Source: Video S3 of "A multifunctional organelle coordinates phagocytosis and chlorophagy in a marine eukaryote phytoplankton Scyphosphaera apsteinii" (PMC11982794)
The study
The authors use light, confocal and electron microscopy and flow cytometry on cultured diploid, nonmotile, photosynthetic cells (strain RCC1456) to ask whether they ingest particles, and to characterise a prominent acidic vacuole inside them.

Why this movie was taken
It belongs to the examination of what the vacuole contains. One cell, with its calcite scales removed (decalcified), is imaged in colour transmitted light (brightfield/differential interference contrast). The paper describes the corresponding sequence as a Z-stack, so successive frames are focal planes through the cell, not time points; step size is not stated. No fluorescent marker is shown: colour comes from the cell's own pigments and the optics. The paper describes the chloroplasts as large, with lobes and finger-like extensions. The fixed green circle and arrow were added by the authors, presumably to mark the central vacuole. Single panel; scale bar 50 µm; no clock. Prey treatment of this cell is not stated.

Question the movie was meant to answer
What does the circled region look like through the depth of the cell, and what, if anything, is inside it?

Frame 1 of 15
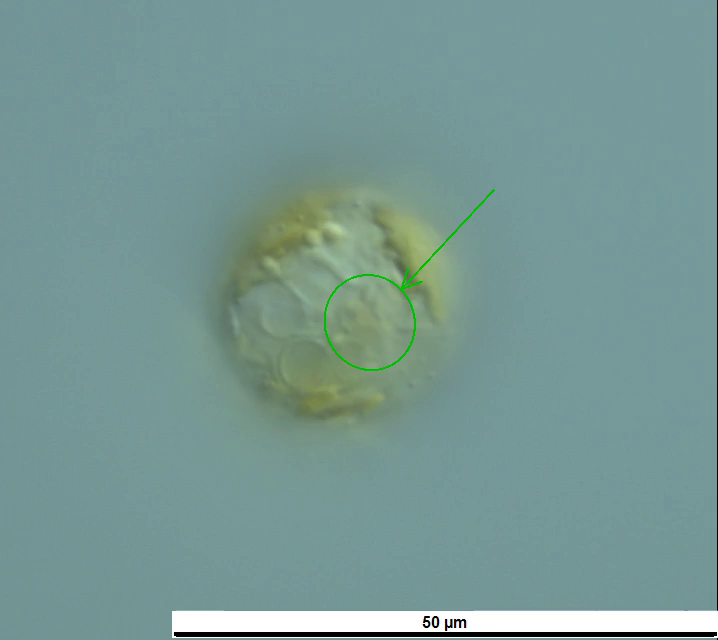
The cell is a diploid, nonmotile coccolithophore about 22 µm across in this plane, stripped of the calcite scales that normally cover it, so its interior can be seen directly. It lives by photosynthesis: plastids packed with chlorophyll and, as in other haptophytes, accessory carotenoids such as fucoxanthin harvest light, and here they form pigmented lobes pressed against the periphery, leaving much of the middle clear. That peripheral placement probably favours light capture and carbon uptake while leaving room for other compartments. Smooth, round, pale bodies lie on the side away from the arrow; they could be vacuoles, storage bodies or, for one of them, the nucleus, and without a marker I cannot assign them. Two straight oblique lines run from beside refractile granules at the plastid toward the marked region, probably walls or thin cytoplasmic strands between clear compartments. The granules may be lipid or other reserves.

The question is whether the central vacuole, marked by a drawn ring about 8.5 µm wide, holds material. Acidic vacuoles in other protists can digest ingested prey, but can also recycle the cell's own components or store ions and polymers. In this focal plane the ringed region looks granular, with small irregular bodies and a faint pigmented tint, and no bounding membrane is resolved, so the vacuole's own size cannot be read here. The granules could lie inside it or in cytoplasm above or below it; deeper planes should help separate these.

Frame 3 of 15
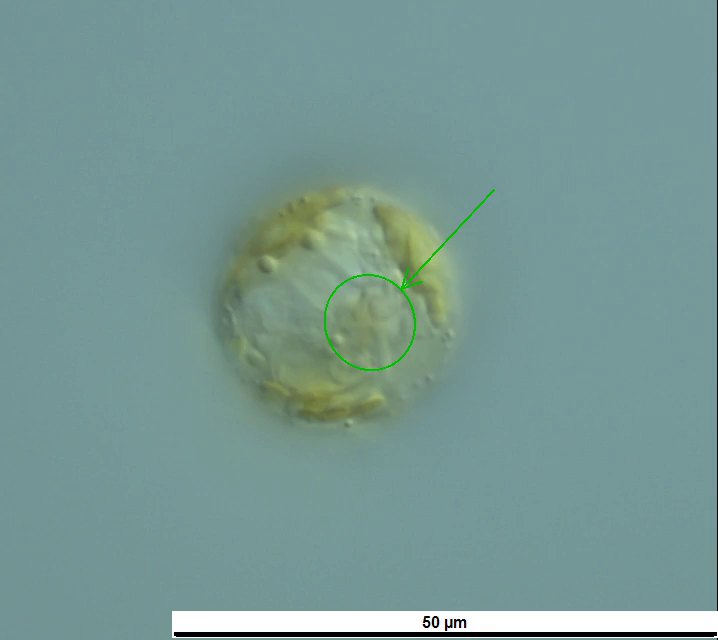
The cell's marked compartment keeps its heterogeneous contents as focus moves through it, which favours particulate material with some depth over a single layer of cytoplasmic granules. Within it, a weakly pigmented, irregular core now stands out, with a small rounded body beside it and a refractile granule near the edge facing the pale bodies. The core's tint could come from partly degraded pigment, from ingested material or the cell's own turnover, but a plastid finger just out of focus would look similar. A continuous vacuole membrane is still not resolved, so containment remains unproven.

The smooth pale bodies lose their outlines over the same planes, so their edges lie mainly at the earlier level. The plastid lobes persist and sharpen along the periphery, consistent with thick plates following the cell's curvature. Two smooth spherical granules border one plastid; they are probably lipid or another reserve fed by photosynthesis, though nothing here identifies their chemistry.

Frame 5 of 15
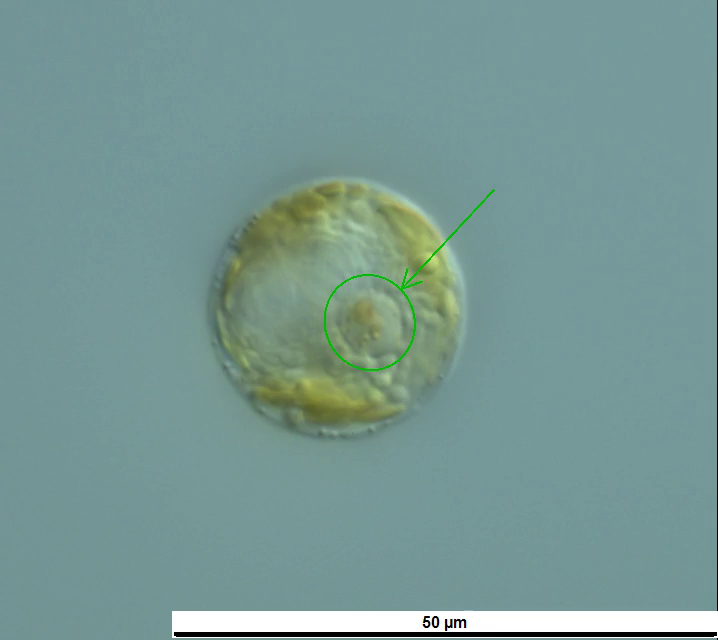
The cell's central compartment now reads as a vacuole with solid contents: a rounded boundary about 6 µm across surrounds a mostly clear lumen, and a compact pigmented body a little over 2 µm wide sits off-centre inside, with a few small refractile granules and a paler mass beside it. The core sharpens over successive planes, and clear space separates it from the boundary toward the arrow and the thick plastid lobe; this supports containment and weakens the plastid-finger explanation. On the side facing the pale compartments the boundary is not resolved, so the core could touch the wall there. Its hue is slightly browner than most of the plastid, which would fit partly degraded pigment but does not prove it. In other protists, acidic vacuoles break down chlorophyll-containing prey or the cell's own plastid fragments into such residues; this view cannot tell the two apart. Small bodies crowd the outside of the boundary, possibly vesicles delivering enzymes or membrane, though none is seen fusing.

The cell's outline widens to about 24 µm, so this plane lies near the equator. The plastids still line the periphery, around a large, smooth clear region that could be another vacuole or the nucleus. Short, wavy parallel lines near a gap between two plastid lobes, sharpest in the plane just before, could be stacked Golgi membranes or folded membrane.

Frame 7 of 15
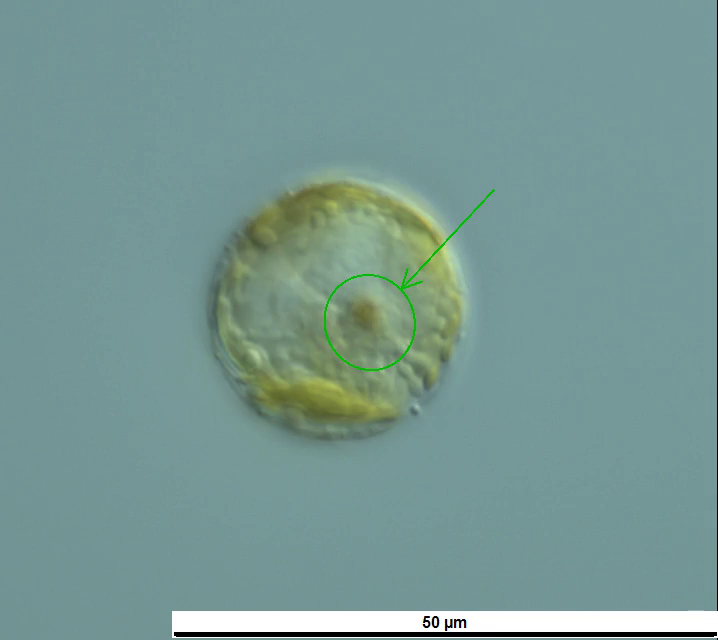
The cell's vacuole holds its pigmented body to one side of the lumen rather than in the middle. In the plane just before this one the boundary is sharpest, about 6 to 6.5 µm across, with the core crisp, two-lobed and bordered by broad clear fluid toward the arrow; on the side of the pale compartments little clear space remains and the wall is not resolved, so the core may rest near or against it. Now the boundary fades while the core remains as a softer, darker patch, so focus has probably moved past the vacuole's mid-level. The fine granules beside the core drop out, placing them at the earlier level. The core's strong, brownish tint where it is sharpest shows real pigment, but part of its extra darkness now comes from defocus and need not mean more pigment. A compact, uneven clump fits partly broken-down material, but its origin, prey or the cell's own plastids, stays open.

Around it, the peripheral plastids persist, and rounded bodies beside the flank plastid come into focus, perhaps vesicles or reserves. An oblique edge, faint or absent in the two preceding planes, crosses the large clear region again on nearly the same course as a line in the first planes. It is possibly a membrane between compartments, hinting that this region is more than one.

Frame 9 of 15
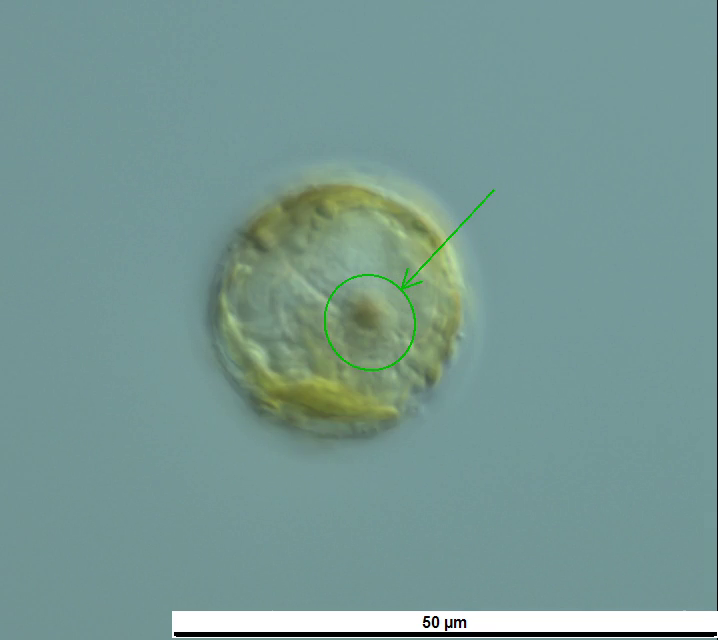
The vacuole's pigmented body appears to lie above or below this focal plane. Its edge softens and its patch darkens without spreading or moving sideways, while its brown tint weakens; this is expected for one compact body acting partly as a small lens out of focus, rather than a plastid finger crossing the region. The darkening therefore does not show pigment building up, and the weaker tint does not show pigment leaking or the body breaking up. No second pigmented body comes into view here.

The large clear region now looks divided: the oblique edge seen earlier sharpens into a line running from near the peripheral plastid to the vacuole's margin. It is probably a membrane or thin cytoplasmic strand between two compartments, perhaps nucleus and vacuole. Faint curved lines on its far side could be stacked Golgi membranes, which are prominent in other haptophytes, or folds of a compartment wall.

Along that flank, the plastid forms a thin band that appears to join the thick lobe, fitting a branched plastid spread beneath the cell surface.

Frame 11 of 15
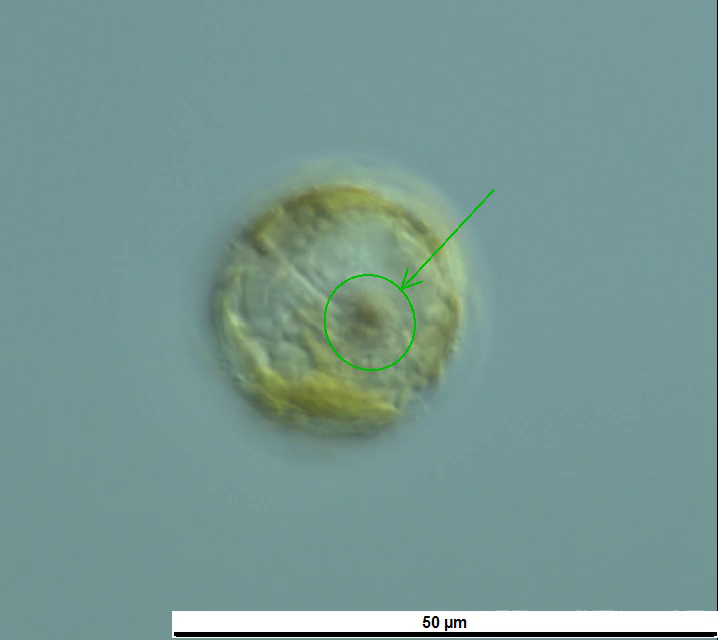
The chloroplast sends a narrow pigmented finger from its thick lobe toward the vacuole's margin, and this finger becomes clearer in these planes. It fits the lobed, finger-bearing plastids described for this species and may simply spread light-harvesting membrane into the interior. The finger appears to stop short of the core's shadow, and it sharpens in planes where the core is already blurred, so the two look like separate objects at different depths. This further weakens the idea that the core is a plastid finger, although a connection outside these planes is not excluded.

The core itself only blurs further and loses most of its brown tint, so its hue can no longer be compared with the finger's here. No second pigmented body appears, consistent with one compact inclusion at an earlier level. Its source, prey or self-digestion, is still unresolved.

The oblique line between the clear regions stays sharp across successive planes, and the stretch in focus extends a little further toward the plastid. A line on nearly the same course was present in the first planes, so a sheet through much of the cell's depth, probably membranes of two compartments pressed together, fits better than a thin strand, although the line was not visible through the middle planes. The curved lines beside it also persist, but still cannot be assigned to Golgi.

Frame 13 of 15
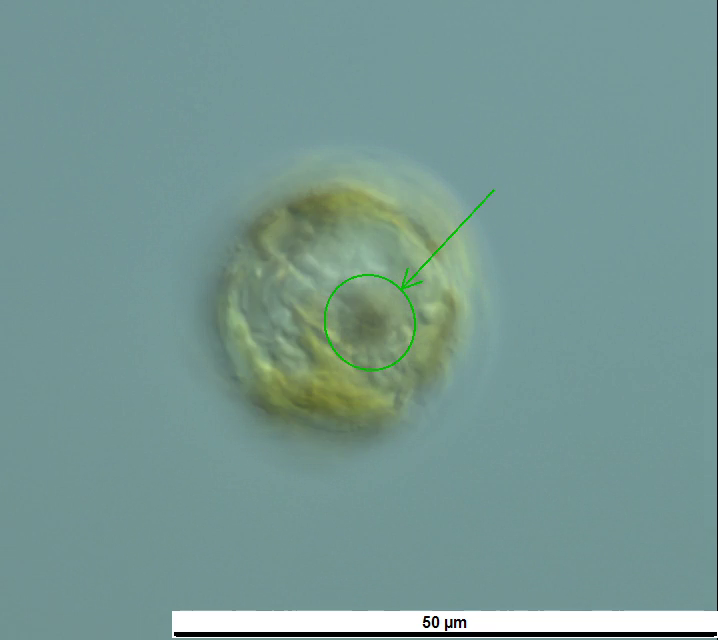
The cell's vacuole is probably being viewed near or beyond its top or bottom surface. The pigmented body is now only a broad, diffuse shadow that has lost nearly all its brown tint and lies about 1 µm from the core's sharp position, so blur and other material near this face of the vacuole probably contribute to it. Small granules come into focus in an arc along the margin facing the thick plastid lobe. Because they are sharp where the core is not, they lie at a different depth, probably as vesicles or reserves in cytoplasm wrapped around the vacuole, though material against its inner wall would look similar. No second pigmented body appears inside the marked region; outside it, two small bright granules near the start of the oblique line sharpen, of unknown nature.

The plastid's inner fingers sharpen and skirt the vacuole's flank without visibly joining the core's shadow, and the thick lobe resolves into uneven ridges, fitting a folded, branching plastid near the cell surface.

The oblique line shortens at its vacuole end while the stretch nearer the plastid stays visible, so the supposed sheet between compartments probably ends or tilts away close to the vacuole.

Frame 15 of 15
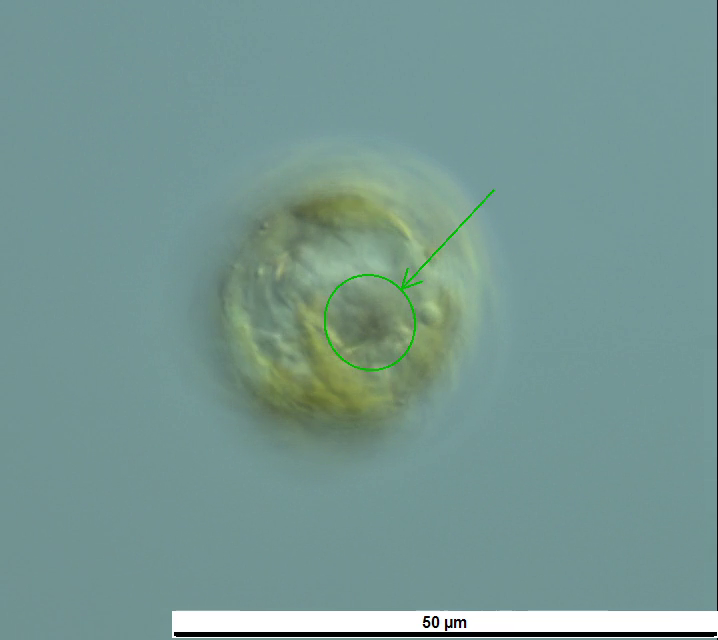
The cell's chloroplast now shows that its narrow inner finger is part of a broader arm: it thickens over these planes and runs continuously from the peripheral lobe along the vacuole's flank. It does not visibly join the dark patch inside the vacuole, so the two remain best read as separate. The arm probably carries light-harvesting membrane over this face of the cell as the focus nears the surface.

The vacuole's core is no longer recognisable as such: a nearly untinted shadow remains, about 1.4 µm from where the core was sharp and closer to the middle of the vacuole, so it may include other structure at this level. Granules with a short curved edge mark the margin facing the thick lobe, perhaps vesicles or membrane around the vacuole. A smooth round body beside the flank plastid sharpens, possibly a reserve droplet or small vacuole. The oblique line is almost lost, while nested arcs persist on the far side; Golgi is possible but unproven.

Across the stack, the vacuole most likely holds one compact pigmented inclusion, set to one side, with some small granules. Its appearance fits digestion, but cannot distinguish prey from the cell's own plastid material.

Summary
This movie is a focal series through one cell, so the changes are depth, not time; no event is seen happening. The decalcified *Scyphosphaera* cell is about 24 µm across at its widest. It keeps its light-harvesting plastids as pigmented lobes beneath the surface, around large clear compartments and an off-centre vacuole. In frame 1 the marked region is only granular. By frame 5 a rounded boundary about 6 µm wide surrounds clear fluid, a compact pigmented body a little over 2 µm wide and a few small granules; boundary and body are sharpest near frames 5–6. From frame 7 the body defocuses: its patch first darkens, then loses its brown tint, and by frames 13–15 only a diffuse, nearly untinted shadow remains, about 1 µm or more from the original spot. Meanwhile a plastid arm comes into focus along the vacuole's flank without visibly joining it. An oblique line between clear compartments is present in frames 1–3, lost around frame 5, sharp again in frames 8–13 on nearly the same course, and almost lost by 15. In other protists, acidic vacuoles degrade ingested prey or the cell's own organelles; the brownish residue here would fit either, but neither process is shown.

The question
The movie answers this partly. The circled region looks like a vacuole with a mostly clear lumen holding one compact, brownish inclusion, set to one side, and some small granules. Frames 5–6 show this best; clear fluid separates the inclusion from the boundary on the arrow side, but toward the pale compartments the wall is not resolved. Frames 7–11 support a single body of limited depth, because it defocuses with almost no sideways shift and no second pigmented body appears. The later shadow is too colourless and displaced to add to this. A plastid finger is unlikely: the inclusion is slightly browner than most plastid in frame 6, and the plastid arm of frames 11–15 lies to the side and at another depth. Companion movies of calcified cells fit this: stained round compartments about 3–5 µm wide lie inside and apart from the plastid lobes, and their titles report LysoTracker staining together with chlorophyll fluorescence. Containment is probable but not proven. This stack does not itself show acidity, digestion, or whether the material came from prey or from the cell.

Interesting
First, small bodies crowd the vacuole's margin (frames 5, 13 and 15). They could be vesicles delivering enzymes or membrane, or merely reserves. Confidence is low. Live imaging with an acidotropic dye and a neutral-lipid dye, followed by electron tomography, would separate these and show any fusion.

Second, tiny beads stud the cell surface, clearest in frames 4–5. They could be attached bacteria, and hence potential prey, or calcite or organic-scale remnants left by decalcification. I am fairly sure they lie at the surface, but unsure what they are. DNA staining, polarised light for calcite, and scanning electron microscopy before and after decalcification would tell.

Third, two sets of parallel lines could be Golgi: wavy ones near a gap between plastid lobes (frames 4–5) and nested arcs beside the clear compartments, away from the vacuole's arrow (frames 9–15). In other coccolithophores coccoliths form in Golgi-derived vesicles (PMC5684398). Folded compartment walls would look similar. Confidence is low. A Golgi dye with a nuclear stain, or serial-section electron microscopy, could identify them and test whether this Golgi also supplies the vacuole.

